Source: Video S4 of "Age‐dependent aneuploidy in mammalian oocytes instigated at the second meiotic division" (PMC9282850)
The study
The authors compare chromosome segregation during the second meiotic division (MII) in oocytes from young adult (11–13 weeks) and aged (47–50 weeks) C57BL/6NCrl female mice, by live imaging and by staining fixed cells.

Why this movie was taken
It is one of a set of example movies, each following chromosomes in a live MII oocyte from an aged mouse. Oocytes arrested at metaphase II were activated with strontium chloride and filmed by confocal microscopy (17–19 sections 1 µm apart, every 1.5–3 min). Chromosomes are red (H2B-mCherry) and centromeres green (CENP-C-EGFP). Blue spheres were added to mark the two sister centromeres of one chosen chromosome. Single panel, 15 frames. The clock is min:s relative to anaphase II onset (time zero), from -15:59 to 15:59. The scale bar is probably 10 µm, as stated for a companion movie; its value was not available for this one.

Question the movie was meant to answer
How do the two sister centromeres of the marked chromosome move, relative to each other and to the other chromosomes, and where do they end up?

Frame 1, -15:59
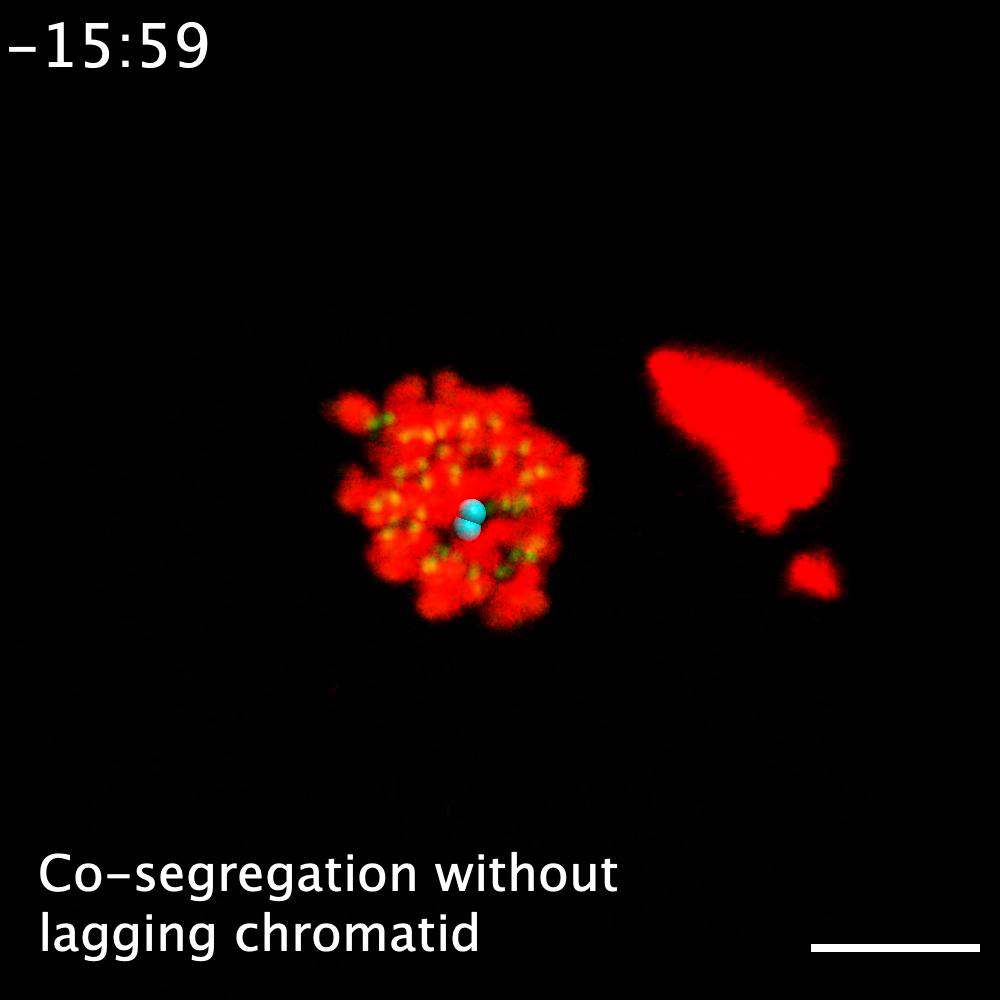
This oocyte from an aged mouse is still in metaphase II, about 16 minutes before its sister chromatids begin to part. A normal mouse egg holds 20 chromosomes here, each a pair of sister chromatids joined mainly near the centromere by Rec8 cohesin. Spindle microtubules, unlabelled here, should attach the two sister kinetochores to opposite poles. Strontium triggers calcium rises that, from other work, activate APC/C; securin and cyclin B are destroyed, separase cuts the remaining cohesin, and one sister goes to each pole. Cohesin declines with maternal age, so the experiment asks whether a chosen pair obeys this rule; the printed label already says this one will co-segregate.

H2B-mCherry shows the chromosomes gathered in a rosette, probably a plate seen nearly along the spindle axis, so poleward separation could be partly hidden in depth. Many CENP-C signals lie as close doublets, consistent with sisters still held together. The marked centromeres touch within the plate, about 1 µm apart if the bar is 10 µm, so nothing yet sets them apart. One chromosome protrudes at the rim, its centromeres facing inward. The dense chromatin alongside, with a small separate piece, is probably the first polar body's.

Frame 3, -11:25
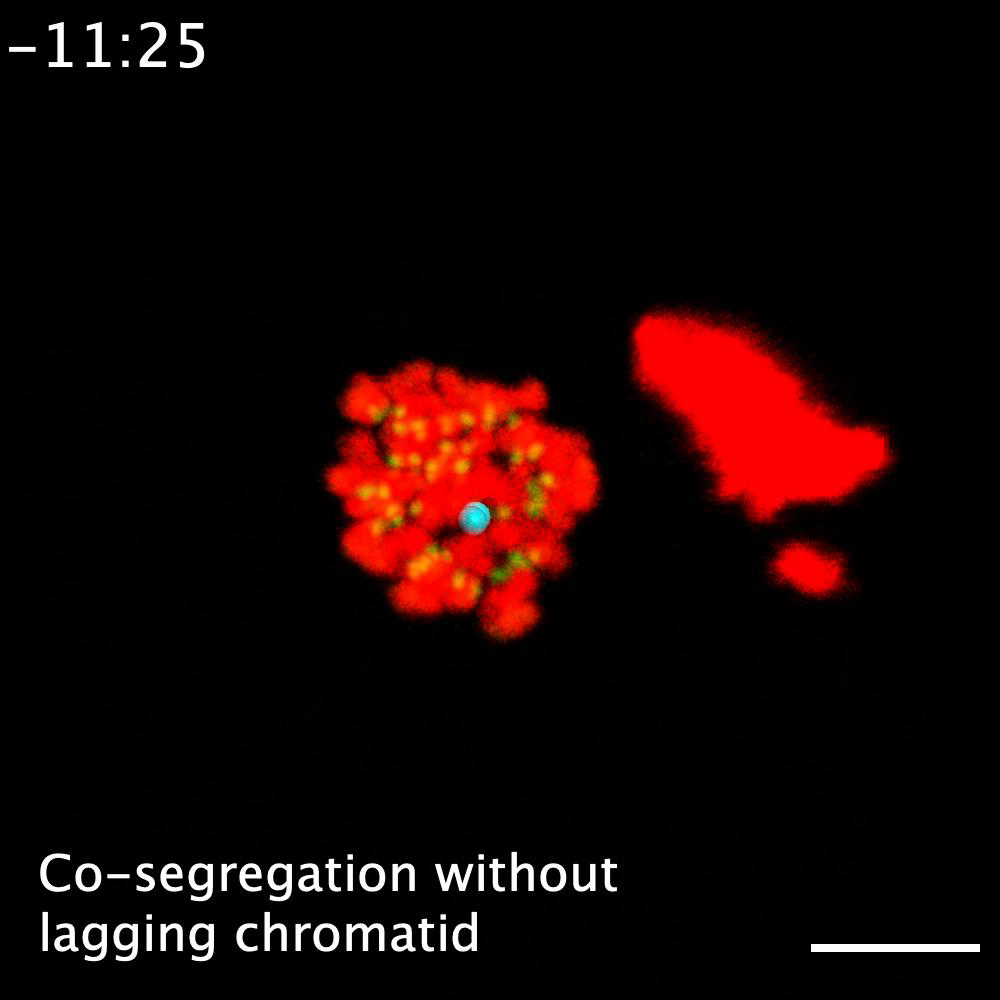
The oocyte is still holding its chromosomes at metaphase, while the marked pair tilts within the plate. Through -13:42 its two centromeres sat side by side in our view; by -11:25 one covers the other almost completely. The sisters probably tilted until they lined up with the line of sight, though they could also have drawn closer together. If we are looking nearly along the spindle axis, the overlap would point the two kinetochores toward opposite poles, as normal biorientation requires; in young mouse eggs the sister axis lies within about 6° of the spindle axis (PMC6680117). The overlap therefore does not foretell co-segregation, and it cannot show which microtubules each kinetochore holds.

The pair keeps its place among the other chromosomes, and the rosette has not begun to split. The chromosome that protruded at the rim has been drawn in over the two intervals, probably by kinetochore pulling and motors on its arms, so the plate is still adjusting. The presumed polar body chromatin spreads and changes shape, separately from the egg's own chromosomes.

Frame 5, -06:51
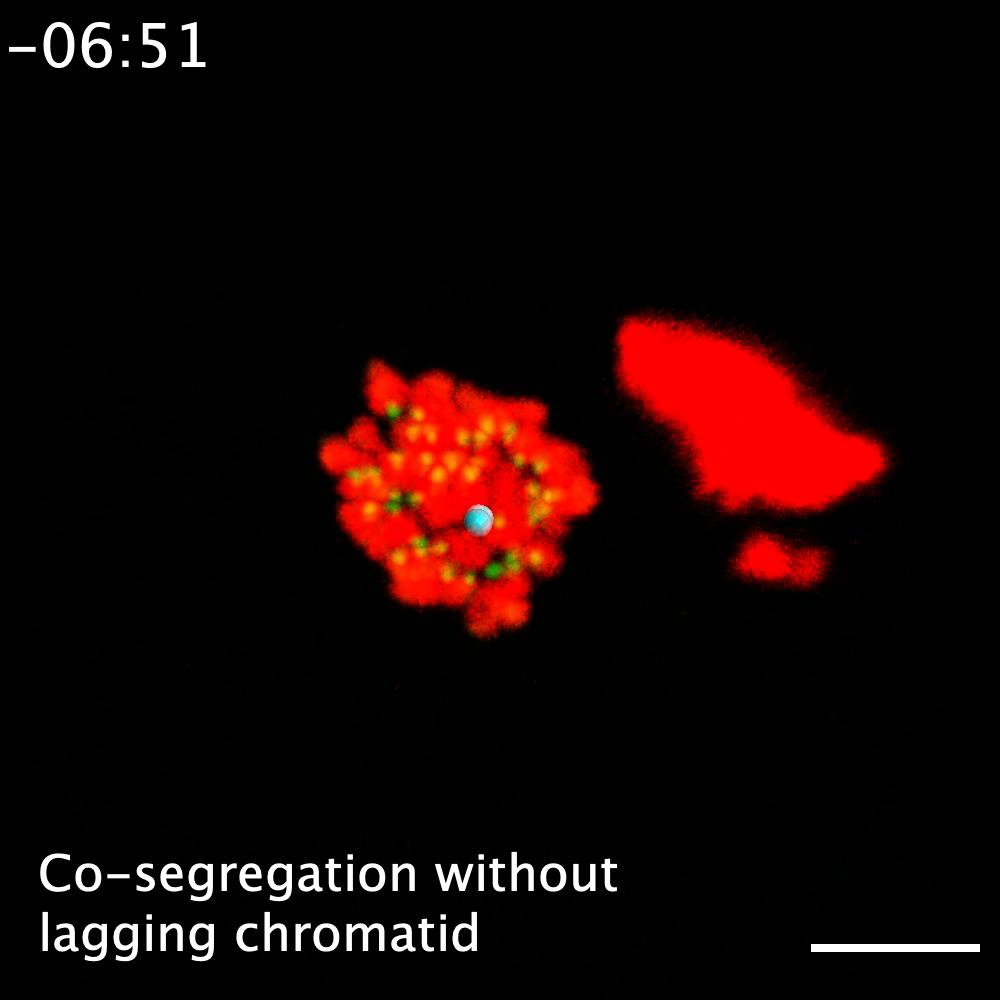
The oocyte is still in metaphase, about seven minutes before anaphase onset, and its marked sisters keep swivelling together as one unit. Their centromeres slid partly apart at -09:08, by less than about 1 µm if the bar is 10 µm, then lined up again by -06:51. Unequal, fluctuating pulls on the two kinetochores could cause this wobble, as could small tilts of the whole spindle. The sisters' continued closeness suggests that cohesin still links them, although any gap in depth is hidden.

The pair keeps its place within the plate, with no sign of early separation. At the plate's edge, chromosome arms shift and stick outward while their CENP-C-marked centromeres lie further in, as expected if microtubules hold the kinetochores and the arms are freer to move. APC/C may already be destroying securin, but the chromosomes show no sign of separase's final cut.

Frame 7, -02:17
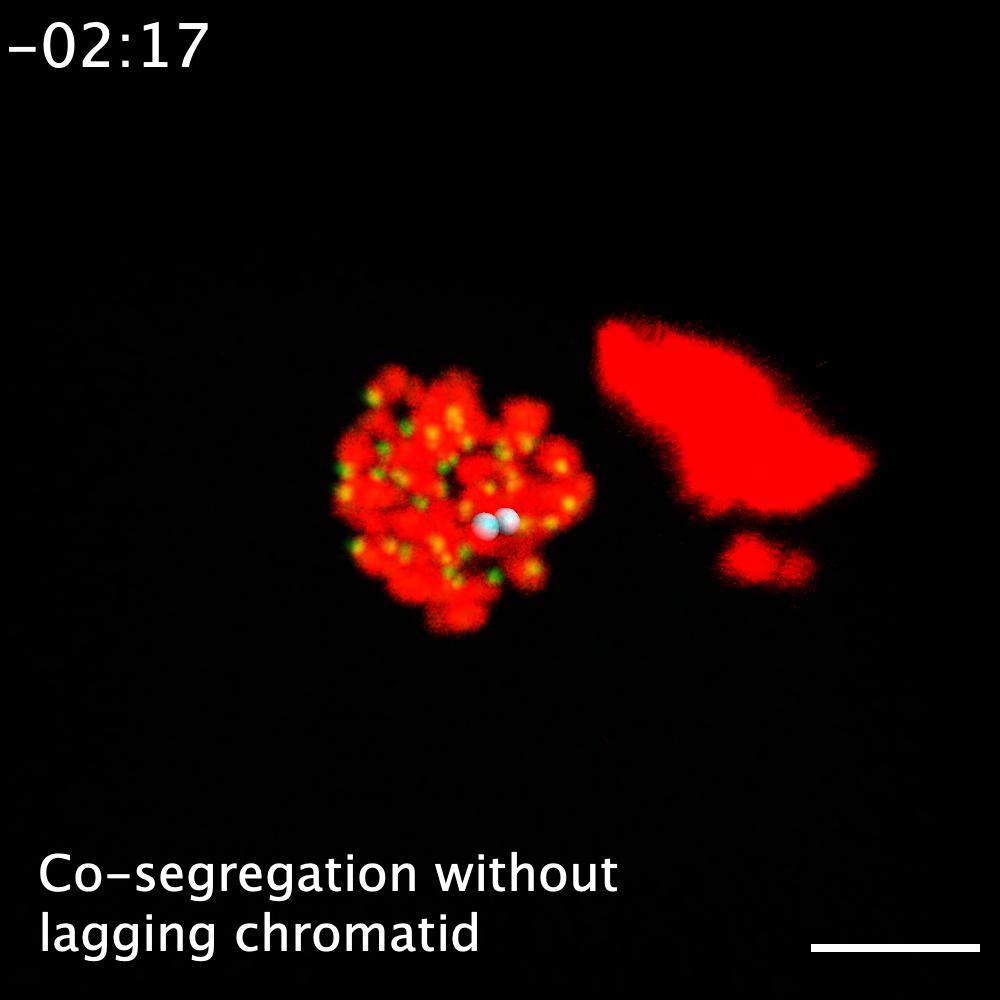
The oocyte is about two minutes from anaphase onset, and its marked sisters have turned side by side while the plate around them rearranges. Their centromeres slid partly apart by -04:34 and further by -02:17, to about 1.3 µm if the bar is 10 µm. They still touch and are only slightly farther apart than at the start, so renewed tilting, with some stretch possible, explains this as well as loosening cohesion would.

The plate has become more lobed, with gaps between chromosomes, and several CENP-C signals now sit at its outer edge on the side away from the presumed polar body chromatin. The spindle has probably tilted relative to our view, bringing some of its depth into the image, although chromosomes shifting individually could contribute. A shared tilt could also have exposed the marked pair's separation. No second chromosome set has appeared, so separase's decisive cut is not yet evident, and the pair's final attachments remain unreadable.

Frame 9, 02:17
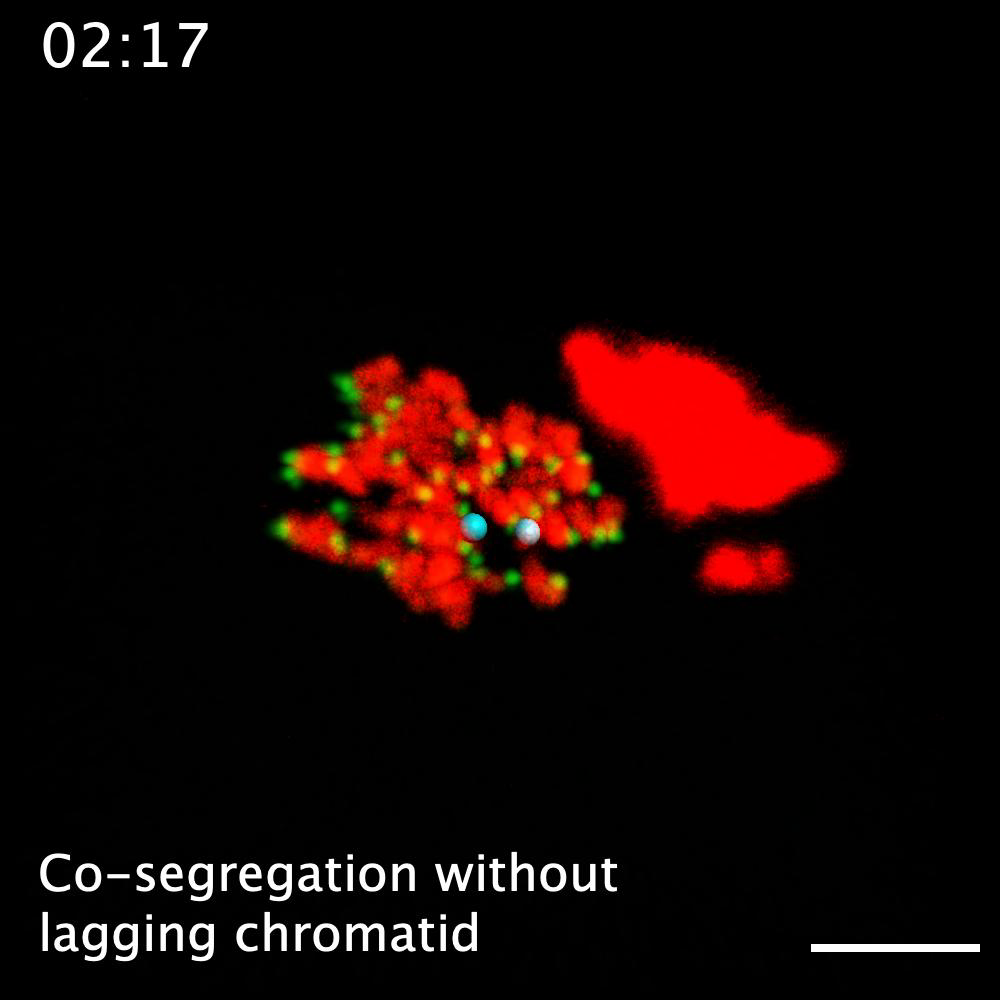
The oocyte has entered anaphase II: separase has probably cut the remaining centromeric cohesin, letting kinetochores pull chromatids toward opposite poles. The chromosomes are resolving into two overlapping sets, one nearer the presumed polar body chromatin and one farther away. CENP-C signals lead at the outer edges of both while arms trail inward, as expected when microtubules pull at kinetochores. The chromosome mass lengthened mostly by time zero, from about 16 to 20 µm if the bar is 10 µm, then only slightly more. Continued spindle tilt probably exaggerates that jump.

The marked sisters have come apart too, from about 1.3 to 2.8 µm by time zero and 3.2 µm by 02:17. Tilt alone is now a weaker explanation; lost cohesion is likelier. They lie on either side of a gap, well behind the leading centromeres. That gap need not divide the sets: several CENP-C signals on its far margin face the presumed polar body chromatin, with chromatin behind them, as expected of the near set. Because the sets still overlap in depth, which one each sister belongs to cannot yet be read.

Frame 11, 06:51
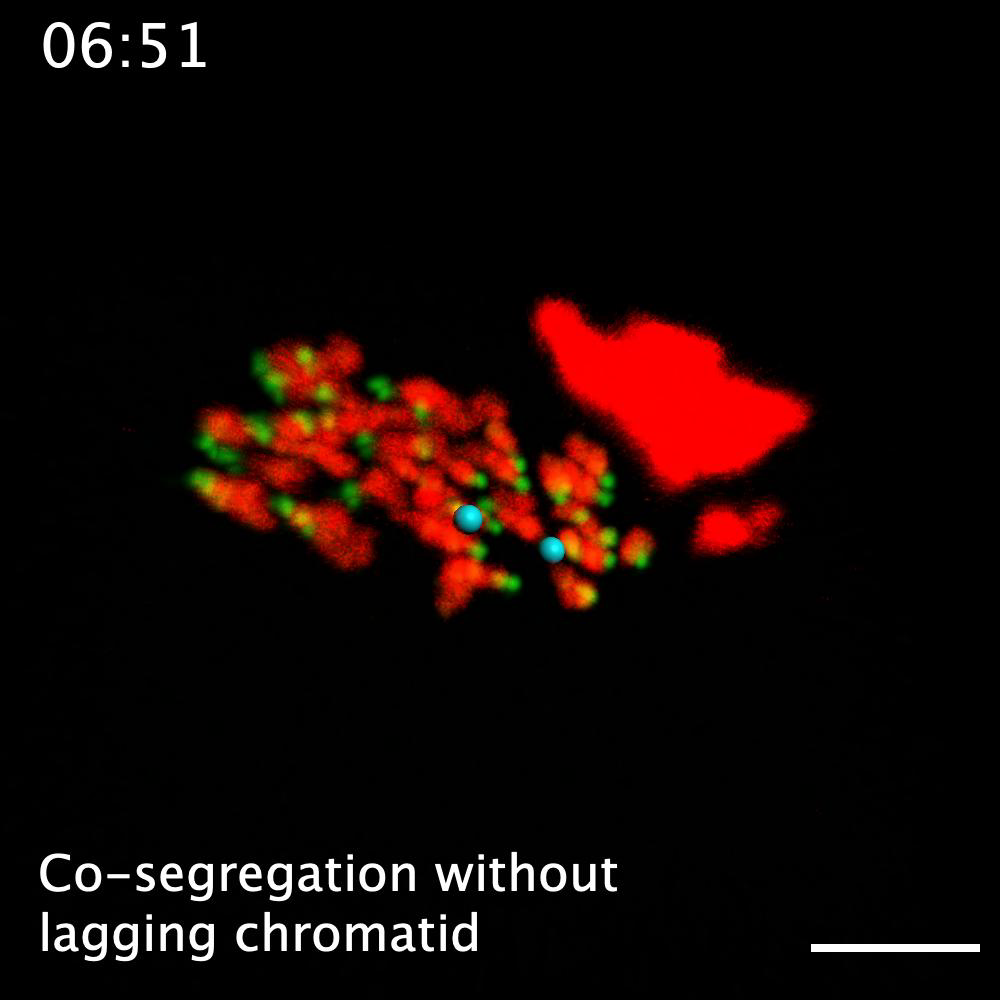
The oocyte is well into anaphase II, and its marked sisters now look as if they are heading toward the same pole, although they are still moving apart. Their separation grew steadily from 3.2 to about 5.3 µm if the bar is 10 µm. Yet the sister nearer the far set is not following it: that set's leading centromeres drew about 5 µm further away from this sister. The presumed polar body chromatin drifted about 2.5 µm in our view while the sister shifted only about 0.6 µm, so relative to that landmark it actually moved roughly 2 µm toward the near side.

Around that sister, neighbouring CENP-C signals face the presumed polar body chromatin, with arms trailing behind, marking it as probably part of the near set. Unmarked neighbours across the same gap spread apart by a similar amount, so the gap probably lies within the near set, seen as an obliquely viewed disc.

Lost cohesion lets sisters part without deciding their poles, so both kinetochores may hold microtubules from one pole. Overlap in depth still leaves the assignment uncertain.

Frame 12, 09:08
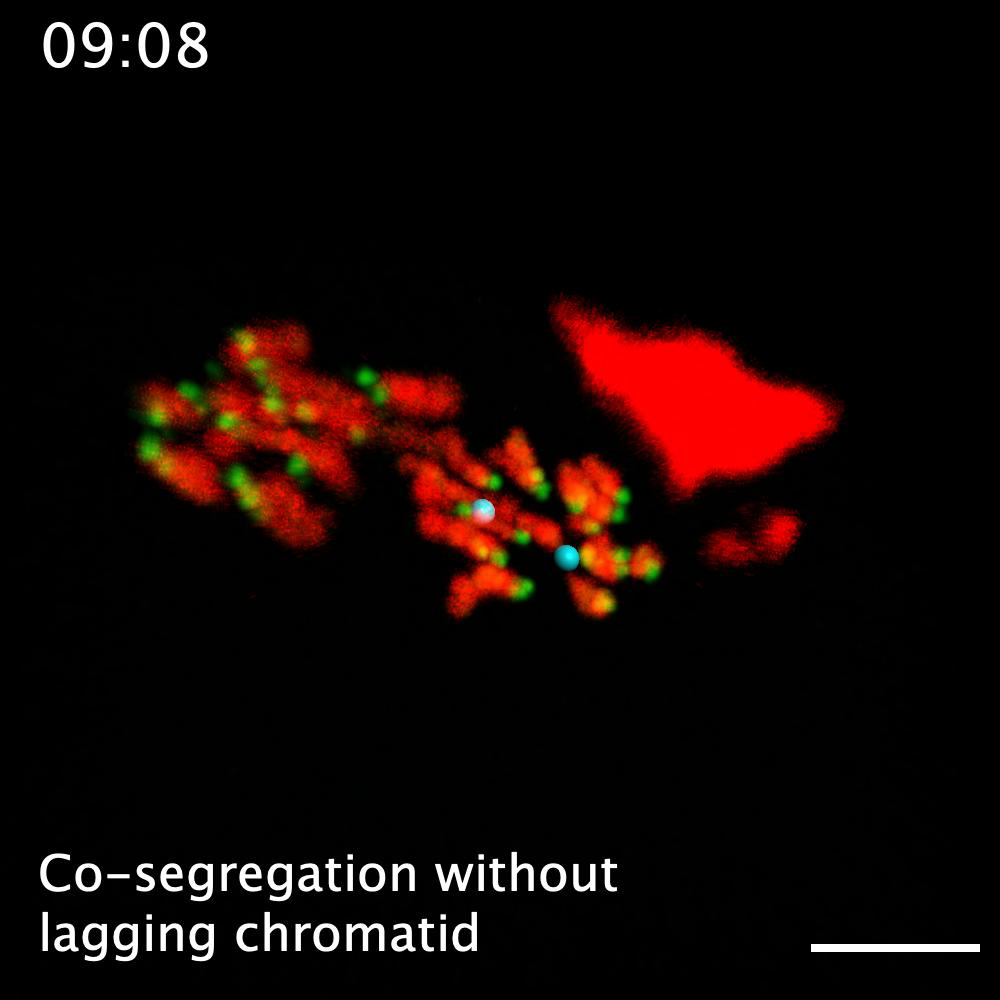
The two chromatid sets are now pulling clear of each other, and both marked sisters stay with the set nearer the presumed polar body chromatin. Each sister shifted about 1 µm toward that side, if the bar is 10 µm, along with its neighbours, but the presumed polar body chromatin shifted about as far, so the egg's drift may explain this part. Drift cannot explain the far set, whose leading centromeres moved about 3 µm the opposite way. The gap between the sets exposes only a narrow bridge of trailing, possibly overlapping, chromatin, and neither sister lies in it. This strengthens the same-pole reading and makes hidden overlap in depth a weaker objection.

The sisters' own separation has nearly levelled off, at about 5.7 µm after 5.3, so they now look like separate members of one set, spaced across its obliquely seen disc. Neither trails alone, which fits both kinetochores being pulled mainly toward one pole. Strong pulls from both poles on one kinetochore would more likely leave it lagging, but the unlabelled microtubules leave the attachments a guess.

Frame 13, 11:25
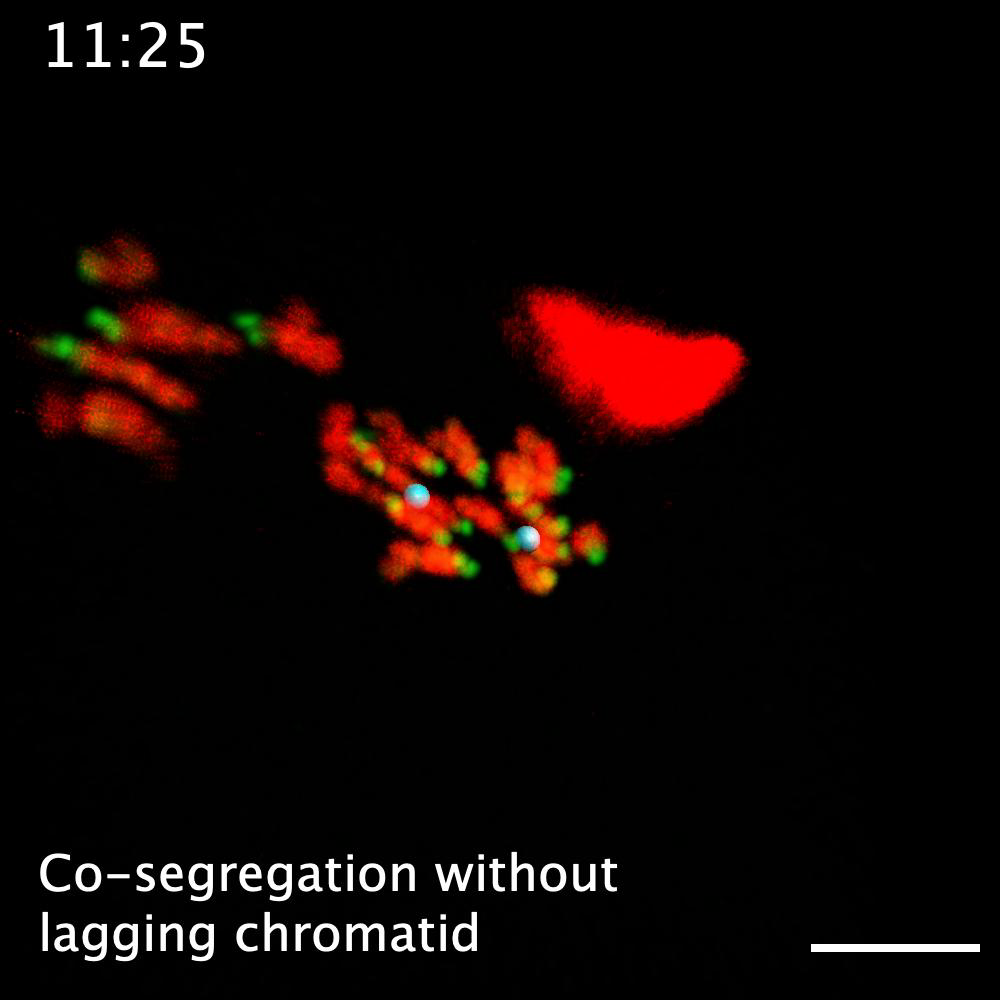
The two chromatid sets have now separated completely, with both marked sisters on the same side, in the set nearer the presumed polar body chromatin. The narrow chromatin bridge is gone. The far set's rearmost visible chromatid, its CENP-C leading and arms trailing, moved roughly 4 µm further from the near set if the bar is 10 µm. This is probably spindle elongation in anaphase B, perhaps with continued kinetochore pulling.

The near set shifted toward the far set by about 3.5 µm with its arrangement largely preserved, and the presumed polar body chromatin moved similarly. The egg probably drifted or rotated, so this is not a retreat from the pole. Fewer, dimmer far-set chromatids suggest some left the imaged depth, so the sets cannot be counted.

The spheres' separation rose from 5.7 to about 7.0 µm, but this is probably not further parting. The leading sphere moved about 1 µm past its neighbours to where an adjacent CENP-C signal should now be, and an unmarked CENP-C signal is exposed where the marked one should have been carried. The sphere was probably re-placed, while the sisters themselves rode along with the set. Either signal belongs to the near set, and neither lags, so the case for co-segregation is strengthened.

